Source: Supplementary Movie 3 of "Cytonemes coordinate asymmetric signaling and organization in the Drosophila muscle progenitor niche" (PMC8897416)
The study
The authors look at adult muscle progenitors (AMPs), stem cells that lie on the basal side of the Drosophila larval wing imaginal disc, which serves as their niche. They use fixed and live imaging and genetics to study cytonemes, thin filopodia specialised for signalling, in these cells.

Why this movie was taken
It is part of the basic description of AMP cytonemes in living tissue. Wing discs were dissected from larvae and cultured ex vivo in a 3D-printed chamber, then filmed by spinning disc confocal (40x oil objective). According to the text, AMPs in the live imaging carry the membrane marker CD2:GFP (green); the genotype is missing from the movie legend available here, and no knockdown or drug treatment is mentioned. Disc cells are not visibly labelled. The single panel is a 3D rendering in a ruled box, with 5 µm between two long ruler marks. Frames are 1 min apart; the printed clock runs from 00:00 to 01:34, read as hours:minutes (94 min), which fits the 95 frames.

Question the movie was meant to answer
How do AMP cytonemes behave over time in a living wing disc?

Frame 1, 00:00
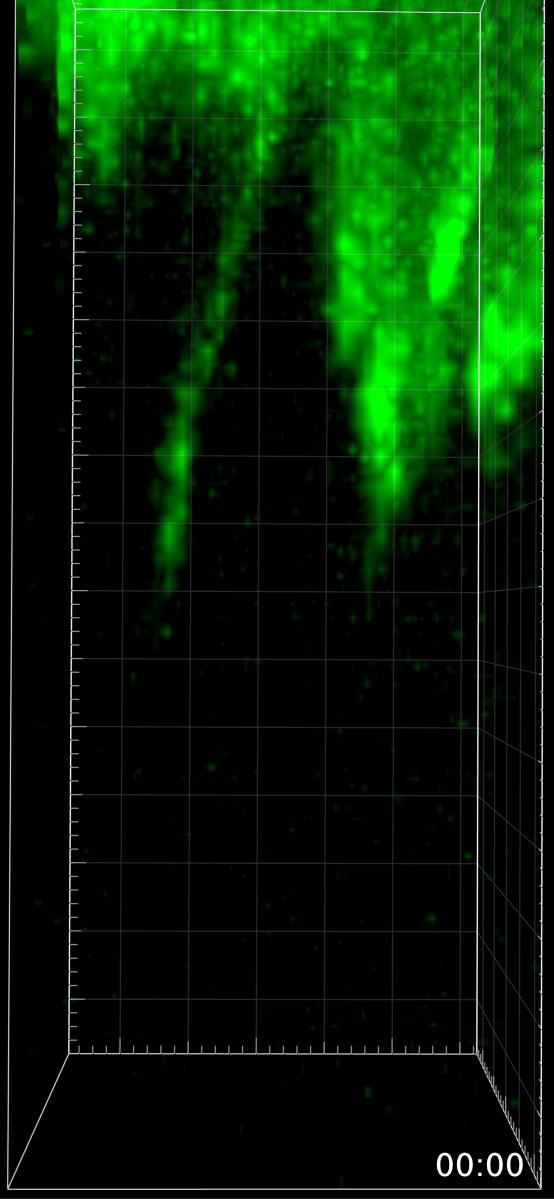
Adult muscle progenitors (AMPs) are stem cells that lie on the basal side of the wing disc epithelium and later build the flight muscles. In other work, FGFs made by the notum epithelium act on AMPs, which express the receptor Heartless, to set their number and location (PMC8021398), and these cells take up Wingless from the disc through cytonemes carrying the receptor Frizzled (PMC4423120). Cytonemes are actin-based filopodia that exchange signal at direct membrane contacts, so a progenitor's hold on its niche may depend on where they grow and how long they last. Filming at 1 min intervals tests whether they are stable tethers or keep extending and retracting.

At the start, the AMPs form a crowded mass, outlined by the membrane marker CD2:GFP, and have already sent processes into the unlabelled space beyond. One slender process runs about 16–18 µm from the mass, beaded and fading at its end. Beside it, a broad projection tapers to a faint, thin tip, probably cell body or bundled membrane giving rise to a cytoneme. The slender process looks a little under 1 µm wide, which could be one filopodium widened by blur or a small bundle. Both point the same way, suggesting shared polarity, probably toward disc cells, but with the disc unlabelled, neither target nor contact can be seen.

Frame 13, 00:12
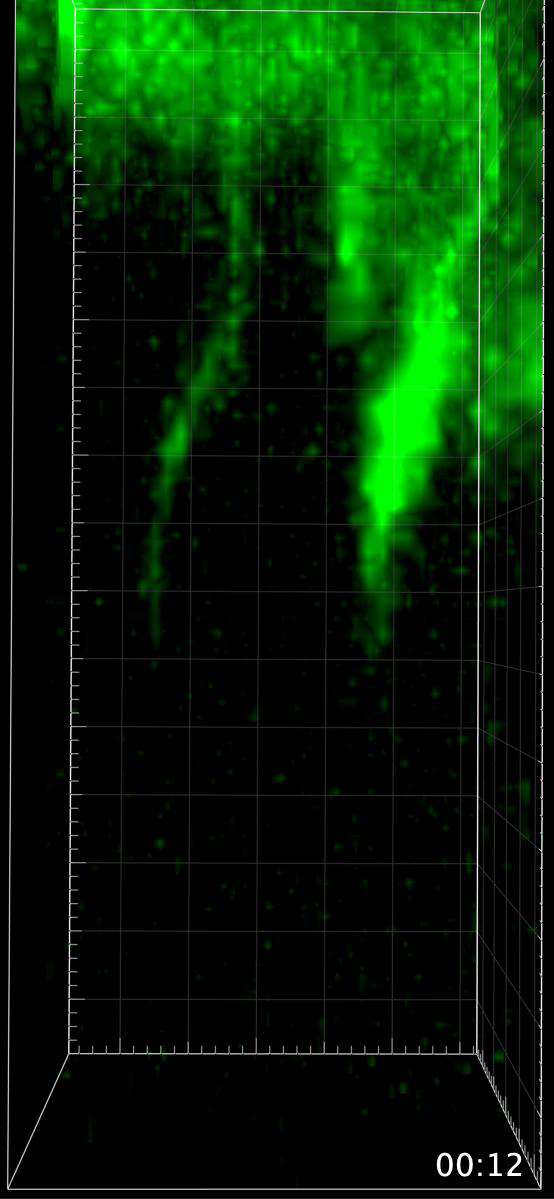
The AMPs keep their slender process but reshape the membrane around it, so within 12 minutes persistence and remodelling coexist. The slender process holds its reach, with tip fluctuations of about 1 µm and no clear net growth. It thins and, from about 4 minutes, bends partway along its length. A bend with little loss of reach suggests a flexible process, perhaps held distally while its base shifts, though drag or tissue drift could also bend it.

The broad projection noted earlier now looks like at least two overlapping processes. A shorter one brightens near the mass from about 6 minutes and dims by 12. The longer one narrows into a distinct process by 8 minutes, its tip about 3 µm farther out, then stops gaining. Between 10 and 12 minutes a thick, bright swelling appears farther along it, probably membrane and cytoplasm, or a cell body, moving outward behind the tip. Movement in depth could also contribute. Actin assembly probably drives the extension, but actin is unlabelled.

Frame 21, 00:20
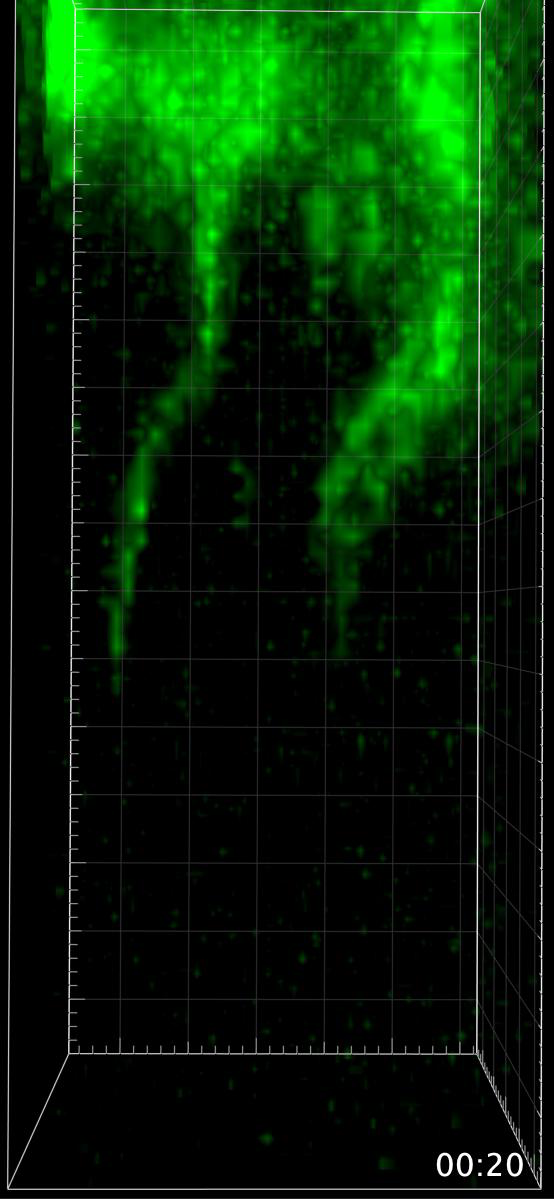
The AMPs keep both long processes while reorganising the membrane along them. The slender process's tip lies about 1–2 µm farther out from 14–16 minutes, then fluctuates without steady growth, and its base brightens by 20 minutes. Such fluctuations would fit actin assembly and disassembly nearly in balance, though a faint tip crossing the detection limit would look similar. Both processes also shift sideways the same way, by roughly 1–2 µm, so tissue movement probably contributes to the changing bend.

The swelling on the second process thins within about a minute, which weakens the earlier idea of a cell body moving outward; transient membrane crowding or overlapping processes fit better. From about 16 minutes this process resolves into partly separate strands, suggesting a bundle loosening or a branch. Its brighter part falls back by about 2–3 µm by 20 minutes while a faint tip persists. Beside it, another short projection brightens at 15–17 minutes, then fades, and the shorter process noted earlier shrinks to a dim stub, by retraction or movement in depth. Long processes thus outlast short ones here.

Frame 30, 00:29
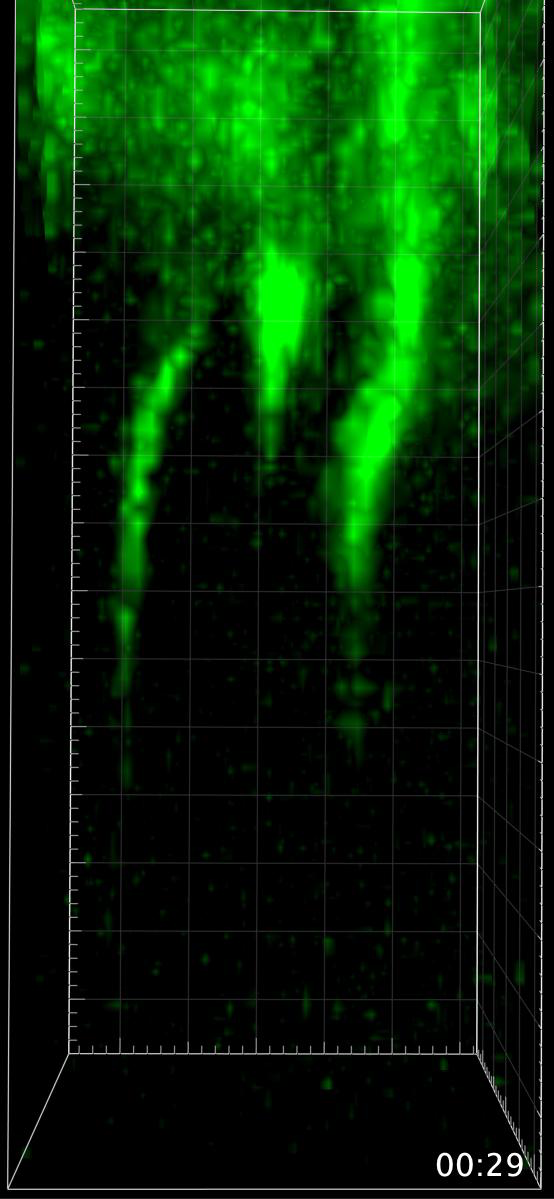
The AMPs push a new process into the gap between the two long ones, while the second long process draws its strands back together. In the gap, short stubs come and go until 26 minutes. A projection then brightens at 28 minutes and becomes an intense wedge with a thin tip by 29. That may be a cell apex or crowded membrane launching a cytoneme, though entry from another depth could also explain such fast brightening.

The second process thickens into one continuous shaft, so its earlier separation was probably a reversible loosening of a bundle rather than a lasting branch. The slender process keeps its distal shaft as its base fades into the mass, probably by thinning or by shifting in depth.

The slender process holds its reach until about 26 minutes. From 27 a faint extension becomes detectable in line with it, and by 29 it lies about 2–4 µm farther out. The second process gains about 3 µm more abruptly at 29. Growth is plausible for both, but near-simultaneous gains in unconnected processes could also mean that faint tips became easier to detect.

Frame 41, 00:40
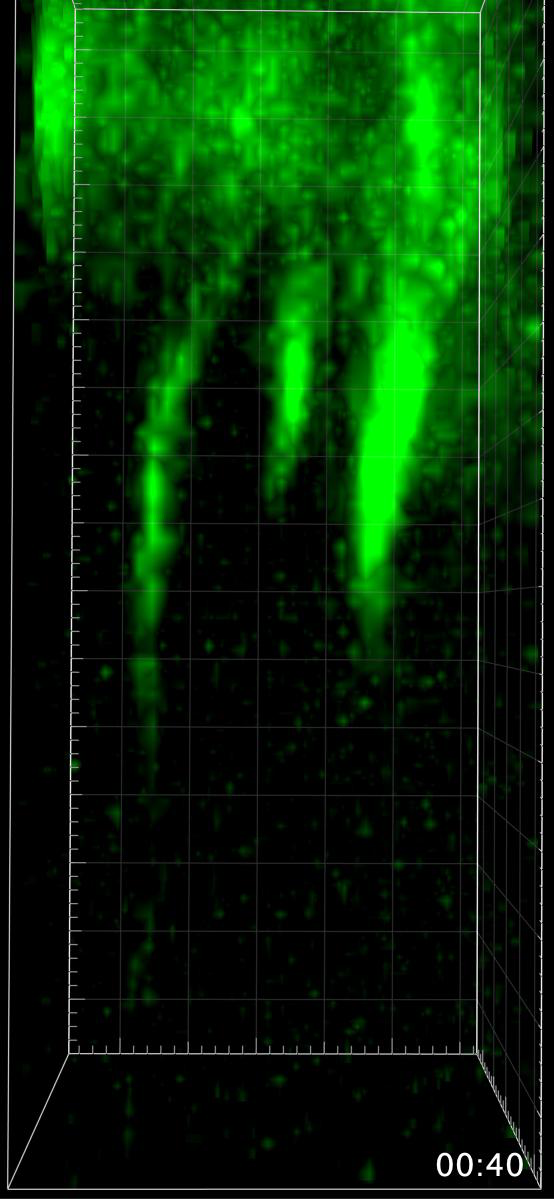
The AMPs now handle neighbouring processes independently: the slender one extends as the second pulls back. The second keeps the reach it gained at 29 minutes until about 34, so that gain was probably real rather than a detection artefact. It then loses roughly 3 µm by 37–38 minutes, as its proximal shaft thickens and brightens. By 40 that bright bulk lies about 2 µm farther out, behind the shortened tip. Membrane and cytoplasm gathering in a retracting process would fit, as would bundled processes overlapping or a cell body moving outward.

The slender process sends a very fine, beaded thread ahead of its main shaft. Faint signal in line with the shaft reaches successively farther from about 30 minutes, and by 36–39 it lies up to about 10 µm beyond the shaft, roughly 25 µm from the mass. That is an advance of around 1 µm per minute. Its recurrence along the same line favours a continuous thin extension over noise, although it is still broken and near the detection limit.

The wedge in the gap stays bulky until 36 minutes, then collapses to a thin spindle by 38 with little loss of reach. It has launched no long cytoneme, so transient membrane crowding or movement in depth now fits better.

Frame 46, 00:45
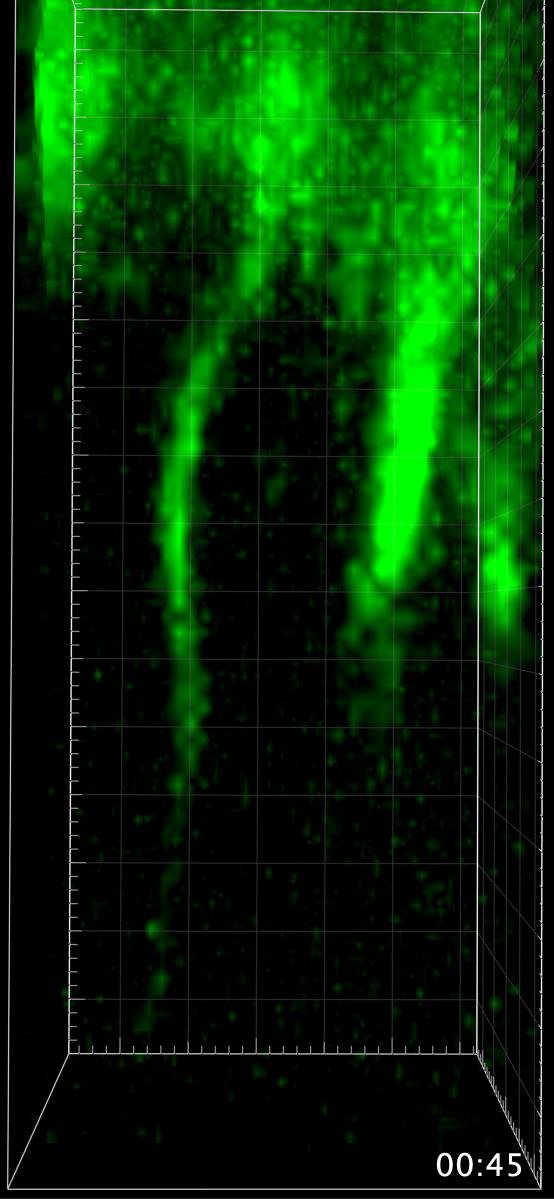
The AMPs consolidate their longest cytoneme while losing the short process beside it. The thread beyond the slender process gains little further reach, about 25 µm from the mass, but from 42 minutes it resolves more often into a thin line, and by 45 it is nearly continuous. Its persistence in line with the shaft argues against noise or detached membrane and supports a very fine extension that filled in after it formed. The shaft's base also rejoins the mass clearly, so its earlier fading was not detachment.

The spindle in the gap dims from 42 minutes and is almost gone by 44. It breaks up in place rather than shortening steadily toward the mass, which suggests thinning or leaving the imaged depth.

The second process regains about 3 µm by 43, then slips back slightly and ends in two faint prongs, perhaps bundle strands parting. Its bright bulk narrows without clear steady advance, weakening the idea of an outward-moving cell body. On its far side, a swelling appears at 44 minutes near the edge of the imaged volume and persists, too suddenly to distinguish growth from entry in depth.

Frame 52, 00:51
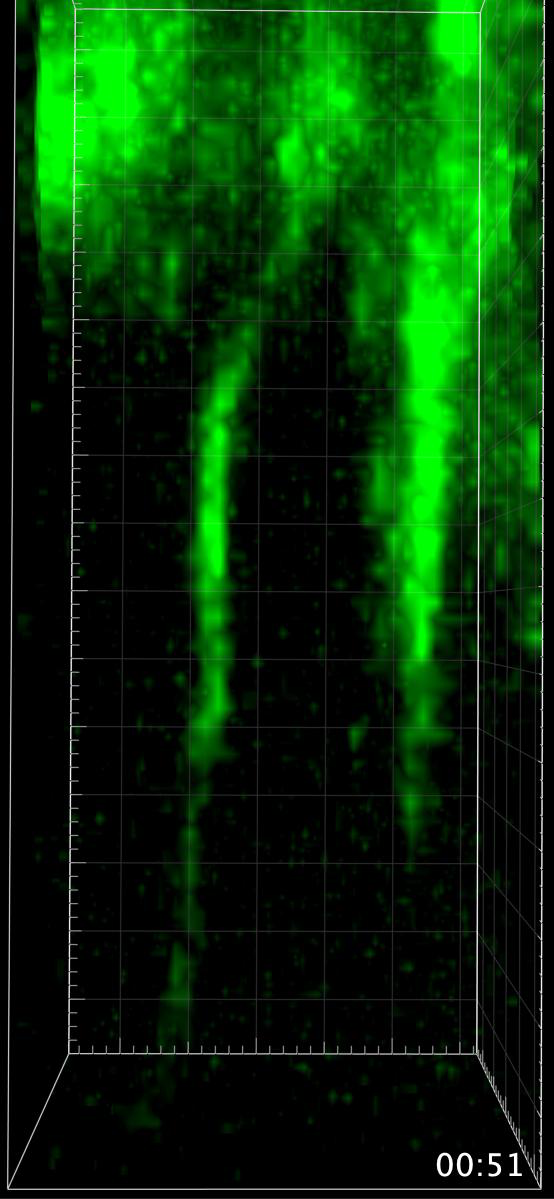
The AMPs hold their longest cytoneme extended while the neighbouring second process lengthens again after its earlier retraction. The thin thread beyond the slender process stays visible every minute, still joined to its thicker shaft, and by 51 minutes faint signal continues 2–3 µm farther out. The abrupt step from shaft to thread, clearest at 50–51, would fit a bundle from which only one or a few filopodia continue, though uneven membrane could look similar.

The second process changes little in reach until 49 minutes, then its tip appears roughly 4 µm farther out at 50 and remains there at 51. Its bright shaft also elongates and narrows, suggesting that membrane is redistributed outward. Rapid extension is plausible, but a tip tilting into the imaged depth could contribute to so sudden a gain. Its two prongs give way to one main tip, with a faint strand alongside.

The swelling on its far side fades at 50–51. Both long processes shift sideways together by about 1.5 µm, probably with the tissue.

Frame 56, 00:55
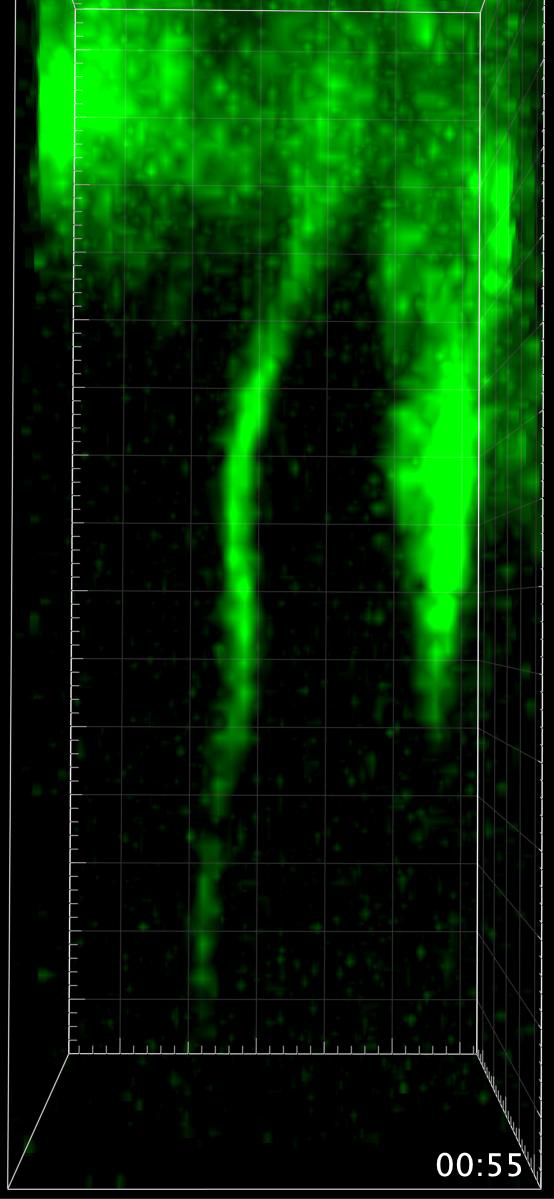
The AMPs retract their second process while keeping the longest cytoneme extended, so neighbouring processes again behave independently. The second process loses about 4 µm, nearly all it gained at 50 minutes. Its tip shortens slowly at first, then by roughly 1.5 µm per minute from 53 to 55. This graded loss fits retraction better than a tip simply tilting out of depth. As it shortens, its shaft broadens into a spindle, while the membrane linking it to the mass dims. The same pairing of shortening and thickening occurred at 34–38 minutes, which strengthens the idea that retracting membrane gathers in the shaft, although a cell body or overlapping processes remain possible.

The longest cytoneme stays about 25 µm long, and its base becomes a continuous strand into the mass from 53 minutes. Its shaft now tapers more smoothly into the thread, weakening the case for an abrupt end to a bundle. The faint signal beyond its tip does not persist, so that apparent advance was brief or noise. Both processes shift sideways by about 0.5–1 µm, probably with the tissue.

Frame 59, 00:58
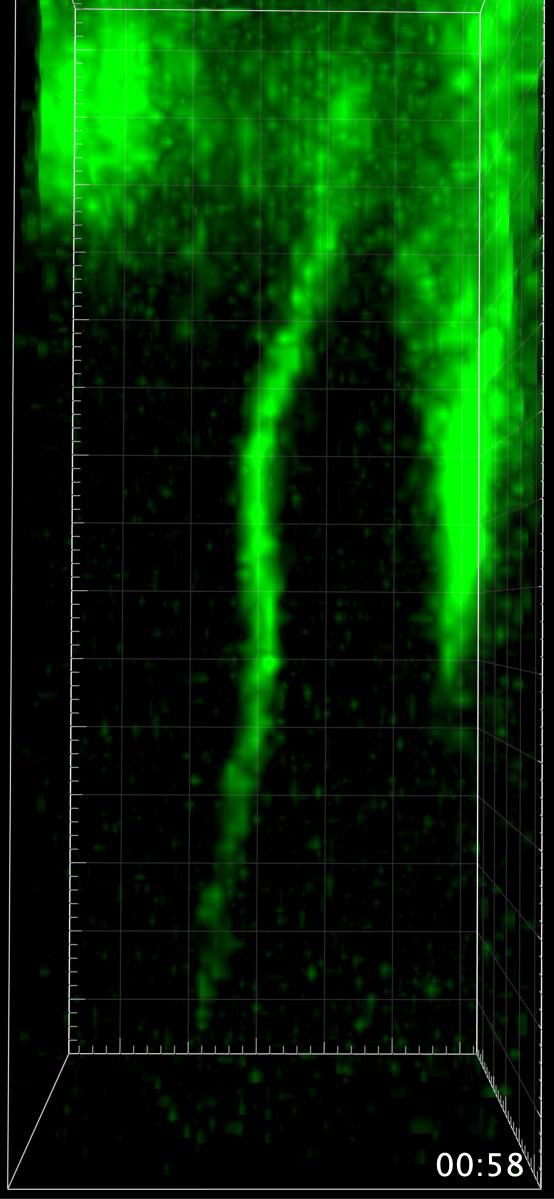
The AMPs slow the retraction of their second process while the longest cytoneme fills in along its length. The second process loses about 1 µm by 56 minutes, then nearly holds its tip, so retraction pauses well short of full withdrawal. Its spindle narrows and joins a brighter strand running back to the mass, as if gathered membrane were spreading toward the base. However, this process is drifting against the edge of the imaged volume, which could trim its outline. Its tip flares to one side at 57 only, too briefly to call a branch.

The longest cytoneme keeps its reach of about 25 µm, and its distal thread becomes nearly continuous with the shaft by 57, further evidence that this is one process. Between 57 and 58 its mid-shaft shifts sideways by about 0.5 µm along with the second process, yet its tip barely moves. That would fit the earlier idea of a hold at the distal end, probably on an unlabelled disc cell or matrix, but contact itself cannot be seen.

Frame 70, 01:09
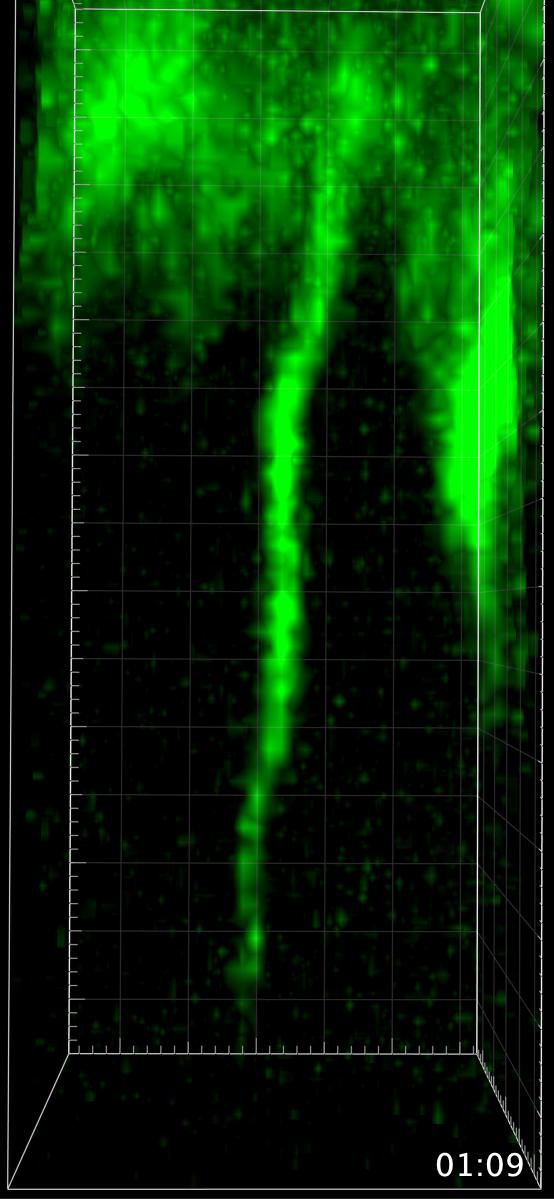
The AMPs reinforce their longest cytoneme while its tip keeps probing. The tip falls back about 1.5–2 µm by 60 minutes, extends faintly to roughly 3 µm beyond its 58-minute reach at 64–65, then slips back. Behind it, the bright shaft reaches about 3 µm farther out by 69 minutes. Membrane spreading outward or filopodia joining the bundle would fit. The tip also moves sideways by about 1.5–2 µm, more than the mid-shaft, and the process straightens. This weakens my earlier case for a fixed distal hold, although a moving target could carry the tip.

The second process withdraws its bright shaft by about 3 µm, mainly between 62 and 65 minutes, while a faint thread persists beyond it. Bulk membrane therefore probably retracts ahead of the thin tip, but clipping at the volume edge could exaggerate the loss. Beside it, another short projection brightens at 62–63 minutes and dims within a few minutes, by retraction or movement in depth.

By 69 minutes, diffuse membrane extends from the mass beside the longest cytoneme, perhaps new protrusions or cells shifting in depth.

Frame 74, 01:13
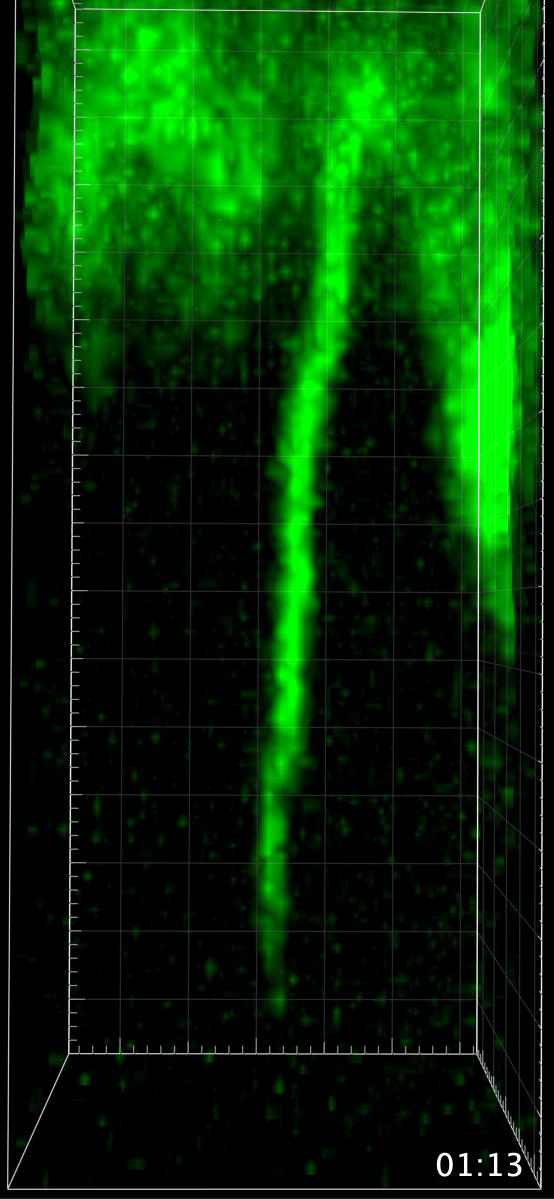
The AMPs keep their longest cytoneme at about the same reach while it straightens and its membrane evens out. Its faint tip falls back by roughly 1.5 µm by 72 minutes and regains most of that by 73, the same small fluctuation as before. The bend in its proximal third relaxes into a gentle curve, and its base brightens where it enters the mass. Smoother brightness along the shaft would fit membrane redistributing within one continuous process, or a bundle tightening. Base, shaft and tip also shift sideways together by about 0.5–1 µm, so the tissue probably carries the whole cytoneme, and any distal target would have to move with it.

The second process keeps its bulky spindle without clear further retraction. The thin part beyond the spindle brightens between 72 and 73 minutes, perhaps membrane refilling it, but the spindle has drifted further against the volume edge, so clipping makes its length unreliable.

The diffuse membrane at the front of the mass persists but launches no distinct long cytoneme.

